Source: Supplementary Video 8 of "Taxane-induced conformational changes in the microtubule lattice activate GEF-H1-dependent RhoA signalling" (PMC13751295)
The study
The authors use cultured human cells and purified proteins to ask how drugs that stabilize microtubules affect GEF-H1, an activator of the small GTPase RhoA. GEF-H1 was already known to be held inactive on microtubules and to become active when it comes off them.

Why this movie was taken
It is one of a set of live recordings in which a microtubule-stabilizing drug is added during imaging. Here the drug is discodermolide (DDM, 10 µM), which binds the same site on microtubules as taxanes. U2OS cells were transiently transfected with GFP-GEF-H1 (left panel) and mCherry-α-tubulin, which labels microtubules (right panel). Both panels show the same field in inverted grey, so darker means more signal. Spinning disc confocal microscopy, one image every 30 s: 10 min before the drug, then 20 min with it. A blue border and '+DDM' mark the frames after addition. The clock is mm:ss. Scale bar 20 µm.

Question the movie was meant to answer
What happens, if anything, to the distribution of GEF-H1 relative to microtubules when discodermolide is added?

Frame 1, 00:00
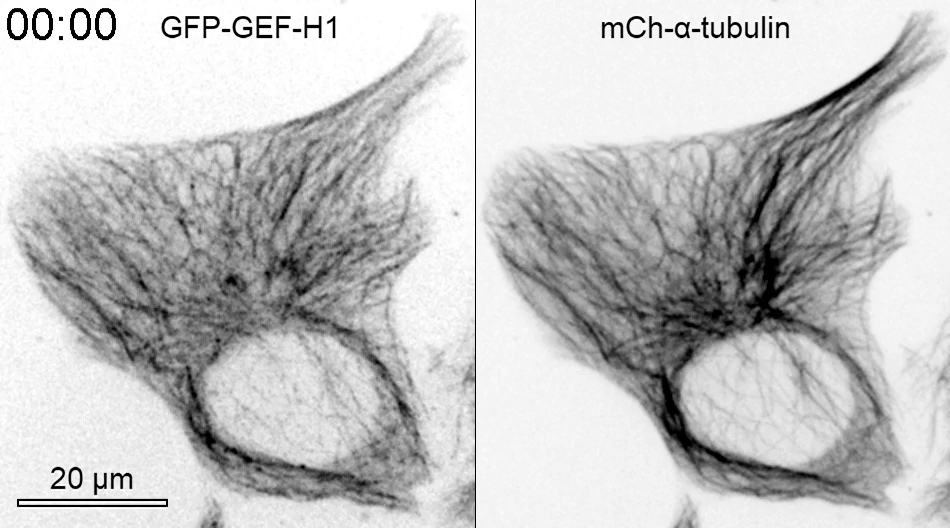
This U2OS cell is holding much of its GEF-H1 on microtubules, the reservoir from which the protein can be released to activate RhoA. From other work, bound GEF-H1 is inactive. Once it comes off, it loads RhoA with GTP, which promotes actomyosin contraction, so microtubule state is coupled to cell tension. Discodermolide occupies the taxane site inside the microtubule lumen and stabilizes the lattice. The experiment therefore asks whether GEF-H1 stays on microtubules that are preserved but altered by a drug, since release would not then require loss of the track.

Before drug, GFP-GEF-H1 traces the same filaments as mCherry-tubulin: the array fanning from a dense focus beside the nucleus, probably the centrosomal region, the bundles curving around the nucleus, and the fine microtubules passing over or under it. GEF-H1 decorates these along their length rather than only at their tips. A haze between filaments suggests a soluble pool as well, though out-of-focus microtubules contribute and overexpression could enlarge it. The thickest tubulin bundles, near the focus and in the long extension, look less prominent for GEF-H1, perhaps from uneven binding or just different display scaling. The nuclear interior is pale in both channels, so GEF-H1 is largely cytoplasmic. One frame cannot report RhoA activity or binding turnover.

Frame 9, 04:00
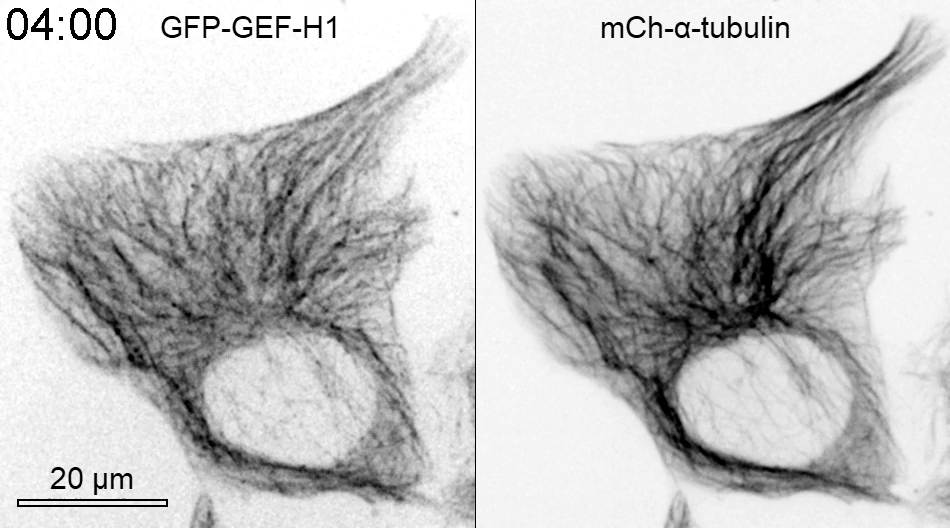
Without drug, the cell keeps GEF-H1 on its microtubules while the array itself rearranges. Along the flank between the nucleus and the broad end of the cell, microtubules gather into a denser bundle over several frames, leaving a few separate filaments nearer the cell edge. GEF-H1 marks the same bundle and the same outlying filaments, so its pattern follows the tracks as they move. Growth and shrinkage, motor-driven sliding and bending by actin flow could all contribute; at 30 s per image they cannot be separated.

A compact GEF-H1 focus near the nucleus, with no equally strong tubulin counterpart, fluctuates in shape and intensity and is no longer distinct by 04:00. It may be a small cluster or an organelle-associated pool leaving the focal plane. The haze between filaments shows no sustained rise. Ordinary remodelling and four minutes of imaging therefore cause no obvious net release, a useful baseline for the drug, although bound molecules may still be exchanging rapidly.

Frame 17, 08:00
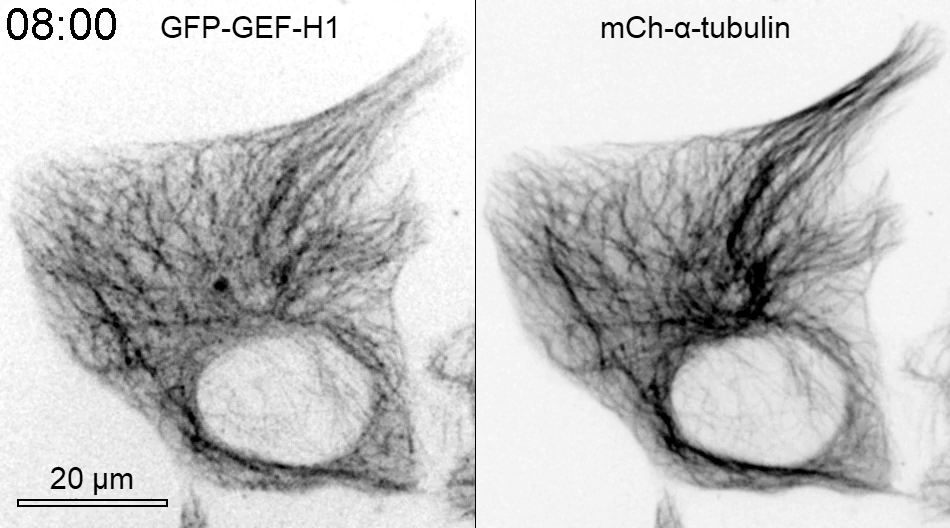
The undrugged cell continues to hold GEF-H1 on its microtubules while the array is remodelled. The flank bundle that gathered earlier loosens into bent, crossing filaments, whereas the microtubules running from the extension toward the perinuclear focus draw into a more distinct curved bundle. GEF-H1 follows both changes, so it remains with the tracks whether they bundle or spread. Motor forces and actin flow probably bend and slide these microtubules, alongside ordinary growth and shrinkage.

A compact GEF-H1 focus is visible again near the nucleus from 04:30, becomes round and dense by about 06:00, and persists to 08:00, still without a matching tubulin accumulation. Its return fits a structure moving through focus, but local assembly is also possible; an organelle-associated pool or overexpression-driven cluster remains a guess. Since it precedes discodermolide, it cannot be a drug response. Haze between filaments shows no clear sustained rise, so the baseline still argues against large net release.

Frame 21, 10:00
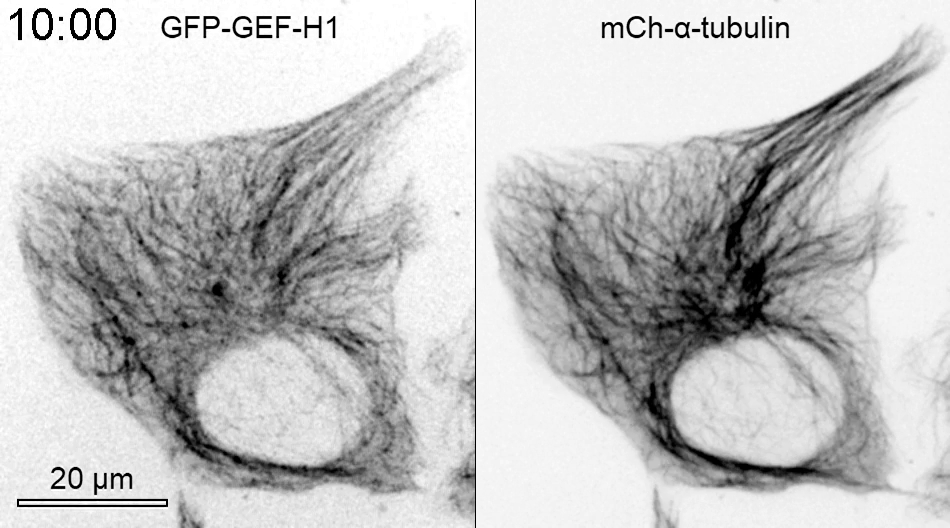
The cell reaches the end of its drug-free period with GEF-H1 still distributed along its microtubules, as no +DDM mark has appeared by 10:00. The flank array keeps bending and crossing, and GEF-H1 follows the changing filaments. It also stays on the bundle beneath the nucleus and on the fine microtubules crossing it. Its brightest spots along the flank mostly sit where filaments cross or kink, so they may simply be overlapping tracks.

The baseline is not perfectly flat. In the long extension GEF-H1 has dimmed by about a quarter over these ten minutes while tubulin fell by about an eighth, so this region loses GEF-H1 signal without any drug, perhaps through thinning, bleaching or maturing bundles that bind less of it. The cell corner beyond the nucleus has also begun to pull inward, opening a small bay by 08:00–10:00, so edge retraction there is spontaneous.

The GEF-H1 focus near the nucleus becomes diffuse at 09:00, shrinks to a faint remnant by 09:30, and is compact again at 10:00 in nearly the same place. Recovery within about 30 s makes vertical movement through the confocal section more likely than disassembly and reassembly, though its identity remains unknown.

Haze between filaments does not rise steadily, and across the whole cell GEF-H1 keeps its match to tubulin. Drug-induced release would have to depart clearly from these drifts.

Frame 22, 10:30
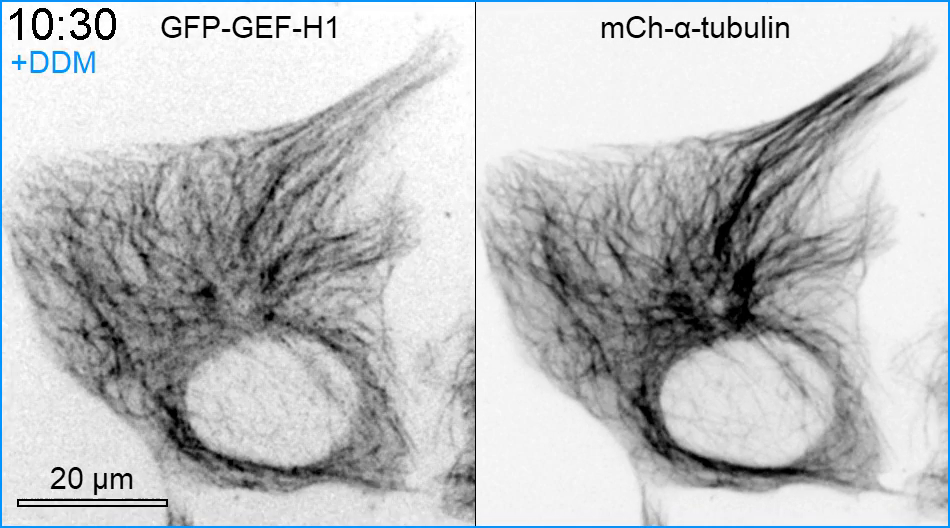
The cell still holds GEF-H1 on its microtubules in this first frame marked +DDM, so release is not immediate. GEF-H1 and tubulin still share the fan of filaments, the extension and the tracks curving around the nucleus, with no obvious rise in haze between them. Discodermolide has been present for at most about 30 s, and it must still mix, cross the membrane and reach its luminal site, so lattice occupancy is probably low or uneven.

The flank microtubules have bent and spread again, as they did before the drug. Along the bundle beneath the nucleus, GEF-H1 looks somewhat fainter and patchier while tubulin remains strong. This could be the first sign of unbinding, but the compact GEF-H1 focus has also blurred, and the whole field shifted together at drug addition, so a small focus change explains both equally well. Only sustained GEF-H1 loss from persisting microtubules would indicate drug-induced release.

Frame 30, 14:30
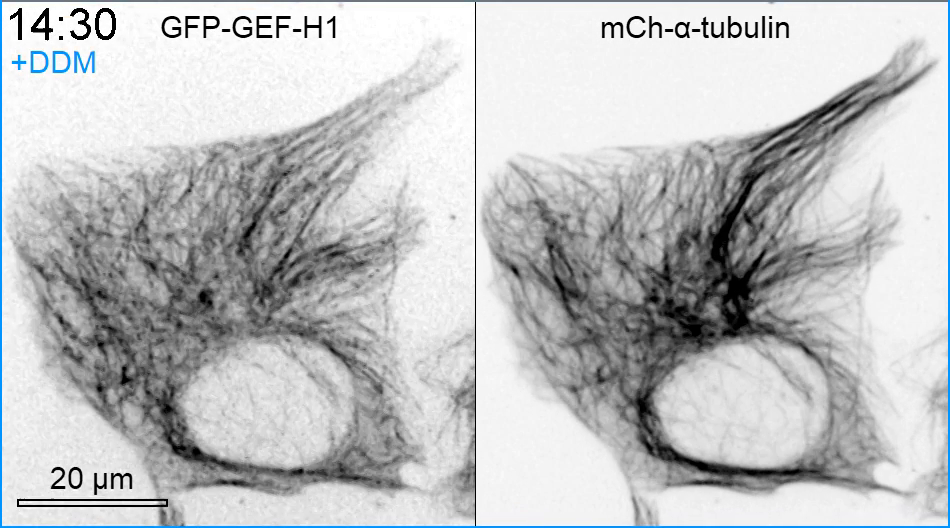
About four minutes into discodermolide, the cell is keeping GEF-H1 on its microtubules. GEF-H1 still traces the fan, the flank mesh and the bundle beneath the nucleus; its contrast on filaments against the space between them is unchanged from before the drug (about 1.8-fold), and its match to the tubulin pattern slips only slightly. The comparison that matters is paclitaxel, which binds the same site: in the companion U2OS recording GEF-H1 leaves most filaments for a cytoplasmic haze within one image, about 30 s after the first marked frame. Nothing like that happens here, so occupying the taxane site is not by itself obviously enough to free GEF-H1.

In the extension GEF-H1 is paler while tubulin persists, but this continues a decline that began before the drug, so it is poor evidence of unbinding.

The flank microtubules become more kinked and looped, with GEF-H1 following them. Stabilized microtubules that keep elongating in a confined space could buckle this way, but similar bending preceded the drug. The compact GEF-H1 focus persists, briefly lobed around 12:30. The bay at the cell corner beyond the nucleus, already forming before the drug, is now a distinct rounded gap. The lower flank, by contrast, is joined to the tip of a separate process, probably a neighbour's, which had been a little way off at the start.

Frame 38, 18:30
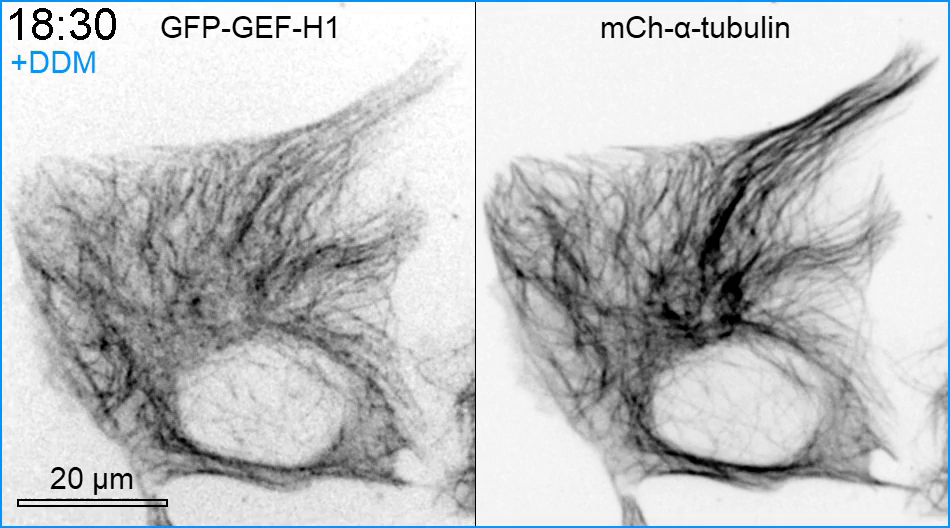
About eight minutes into discodermolide, the cell still holds GEF-H1 on its microtubules. GEF-H1 marks the looped flank microtubules, the fan, the bundle beneath the nucleus and the fine tracks crossing it, and its filament contrast across the cell has not fallen. Paclitaxel had emptied most filaments long before this point in the companion U2OS cell. The outer extension keeps paling for GEF-H1 beside a strong tubulin bundle, yet at roughly the pace seen before the drug, so it is best read as an ongoing local drift. Between the nucleus and flank the GEF-H1 pattern is smooth, but tubulin filaments are indistinct there too and GEF-H1 does not accumulate, so tracks running out of focus explain this better than release.

The microtubule array is what changes. Tubulin filaments stand out more sharply from their surroundings than before the drug, and successive images have become more alike. Both fit a stabilized array in which tubulin is drawn into polymer and bundles, although bundling alone would also make images look more alike.

The corner gap beyond the nucleus has widened since 14:30, and the lower flank is being drawn into a narrowing neck toward the adjoining process, with microtubules aligned along its concave edge. These shape changes suggest tension between attachments, but RhoA activity is not reported.

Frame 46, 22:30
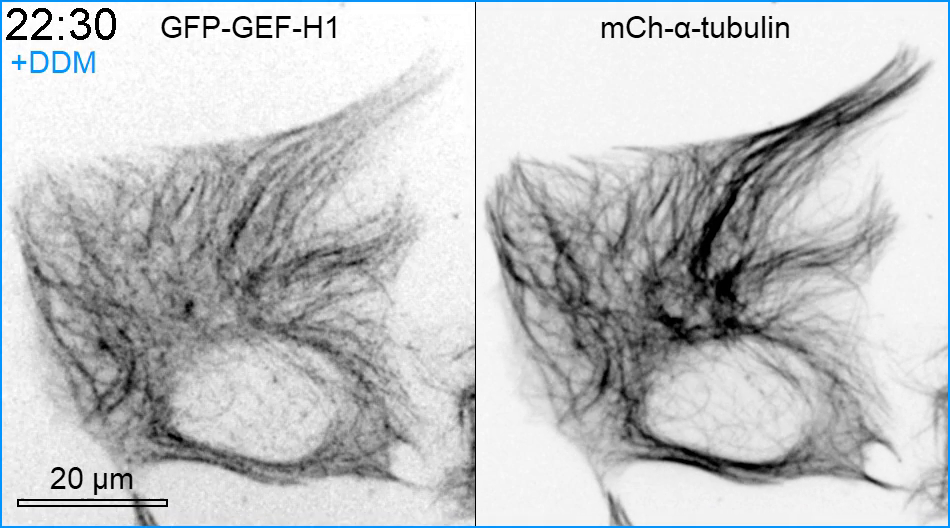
About twelve minutes into discodermolide, the cell continues to retain GEF-H1 on microtubules that are becoming steadier and more bundled. Over the nucleus the GEF-H1 signal is faint and grainy, as it was before the drug, but it still sits on the same fine filaments that tubulin marks, with undiminished contrast; the specks that stand out have tubulin counterparts. GEF-H1 also lines the flank loops, the fan and the bundles beside and beneath the nucleus. The whole cell's GEF-H1 signal is slowly dimming, probably by bleaching, without a compensating rise of haze between filaments, which argues against transfer to a soluble pool.

The extension stays pale for GEF-H1 beside a strong tubulin bundle. In other U2OS cells GEF-H1 prefers dynamic, tyrosinated microtubules over stable, acetylated ones (PMC13559774), so long-lived bundles in the extension could simply bind less of it; this is a guess here.

From about 20:30 microtubules begin to gather along the outer edge of the flank, and the tubulin pattern changes less from one image to the next than before the drug. The compact GEF-H1 focus persists near the nucleus. The nucleus narrows, its short axis now about 15 µm against 17 µm at the start. The corner gap is larger, and the neck between the lower flank and the adjoining process has thinned to a strand, so the cell body is being pulled in between fixed points, by a force this movie does not identify.

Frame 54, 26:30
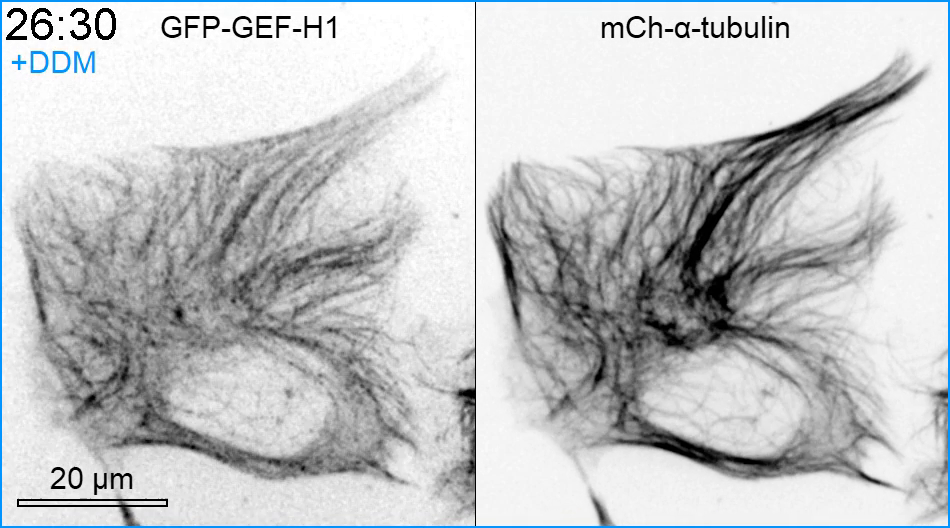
About 16 minutes into discodermolide, the cell has kept both its microtubules and the GEF-H1 on them. GEF-H1 lines the fan, the hooked flank filaments and the subnuclear bundle, and stands out from the space between filaments at least as clearly as before the drug. Over the nucleus it remains weak but still follows the tubulin filaments; a dense spot there is present in both channels. Its total signal keeps dimming slowly, as bleaching would cause, and no haze replaces it. The extension remains the exception, weak for GEF-H1 beside strong tubulin, continuing its long decline.

The array is now bundling strongly. The flank microtubules that had begun to collect at the outer edge form a dense spindle-shaped bundle, leaving a sparser mesh inside, and GEF-H1 marks it too. Tubulin contrast has risen by about a quarter since drug addition while GEF-H1 contrast has barely changed, so GEF-H1 does not keep pace with tubulin on the thickest bundles. Poorer binding to tightly packed or long-lived microtubules, or a limited supply of GEF-H1, could explain this; either differs from the abrupt emptying that paclitaxel causes. Stabilized microtubules may be swept together by motors or actin flow.

The nucleus is narrower still, about 14 µm across its short axis, and tilts as the lower edge arches upward. The strand to the adjoining process is very thin. Tension is likely, but its source is not reported.

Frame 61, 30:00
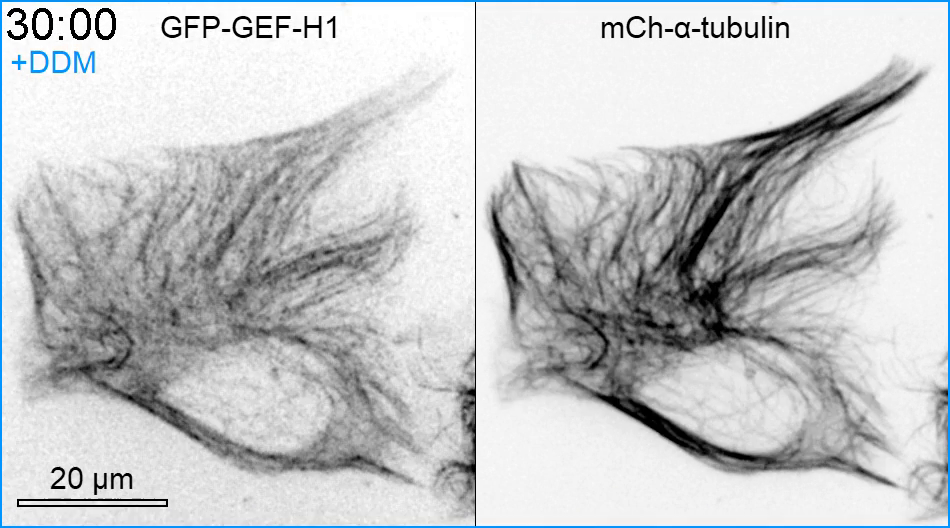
The cell's lower flank snaps inward while its microtubules stay assembled and GEF-H1 stays on them. A thin strand still runs from this corner toward the tip of the adjoining process at 28:00. By 28:30 the gap has opened, and by 29:00 the strand has recoiled into the body and the process has left view. The corner's margin jumps by about 3 µm between 28:30 and 29:00 and creeps little more than 1 µm afterward. The subnuclear bundle swings into a straighter, denser oblique band as the nuclear outline slants with it. This is elastic recoil after a contact or adhesion failed; the neck had been thinning for many minutes, so the load built gradually. Ordinary contractility would suffice, and without GEF-H1 release there is little reason to invoke it, though RhoA is not measured.

Twenty minutes after discodermolide, GEF-H1 still lines the fan, the edge bundle, the hooked flank microtubules and the subnuclear band, and over the nucleus it faintly follows the tubulin filaments. Its match to tubulin is almost the same as before the drug. The band's denser GEF-H1 matches tubulin compaction. What has changed is overall brightness, about a seventh lower and probably bleached, and the balance on heavy bundles, chiefly in the extension, where tubulin has outgrown GEF-H1. The compact focus is faint at 30:00, as it has been before. Retention on stabilized microtubules fits best, with a small, slow loss not excluded.

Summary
Microtubules hold GEF-H1 inactive. From other work, release lets it activate RhoA and raise actomyosin tension. Before drug (00:00–10:00), this cell bent, bundled and spread its microtubules while GEF-H1 followed them; only the long extension slowly lost GEF-H1 signal. Discodermolide, marked from 10:30, did not displace GEF-H1. It stayed on the fan, flank, subnuclear band and fine filaments over the nucleus to 30:00, with the same contrast against the space between filaments and no rise in haze, although its overall brightness fell by about a seventh, probably through bleaching. The microtubules responded instead: they became more sharply outlined, changed less between images and, from about 20:30, gathered into a dense edge bundle. GEF-H1 did not brighten in step with tubulin on the heaviest bundles. Meanwhile the cell narrowed around its nucleus and a neck at the lower flank thinned to a strand, which failed at about 28:30, letting the flank recoil.

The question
The movie's answer is that GEF-H1 largely remains on microtubules after discodermolide. The clearest comparison is 10:00 with 14:30, 22:30 and 30:00. In the companion U2OS recording, paclitaxel, a drug for the same site, sends GEF-H1 from most filaments into a cytoplasmic haze by 11:00, and an independent study reports the same rapid effect in U2OS cells (PMC13559774). Being stabilized at the taxane site is therefore not sufficient for release; the particular drug matters. Paling in the extension is not good evidence of release because it began before the drug. Limits: this is one overexpressing cell, bleaching and bundling both change contrast, and the DMSO control is a shorter recording in another cell line. A small, slow loss is not excluded.

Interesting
Two drugs at one site have opposite outcomes for GEF-H1. Paclitaxel expands the microtubule lattice (PMC10049219, PMC11471893), and discodermolide leaves the tubulin M-loop partly disordered in crystals (PMC10049219). GEF-H1 might read a lattice state that only taxanes produce. I am fairly sure of the contrast and guessing at the cause. Purified GEF-H1 on microtubules carrying each drug, with lattice spacing measured, would test it; so would adding paclitaxel after discodermolide.

The cell keeps GEF-H1 unevenly. The extension is rich in tubulin but poor in GEF-H1 from the start and grows more so. Elsewhere GEF-H1 prefers dynamic, tyrosinated microtubules over acetylated ones (PMC13559774), so long-lived bundles may bind less. GEF-H1/tubulin ratios with acetylation staining, and FRAP by region, would test this.

The flank recoils abruptly although GEF-H1 is retained. Ordinary tension on a thinning contact would suffice, and in a companion recording discodermolide does not make MDA-MB-231 cells contract. A RhoA sensor, traction measurements and vehicle-treated cells would settle whether the drug contributes. The compact GEF-H1 focus near the nucleus precedes the drug and remains unidentified.

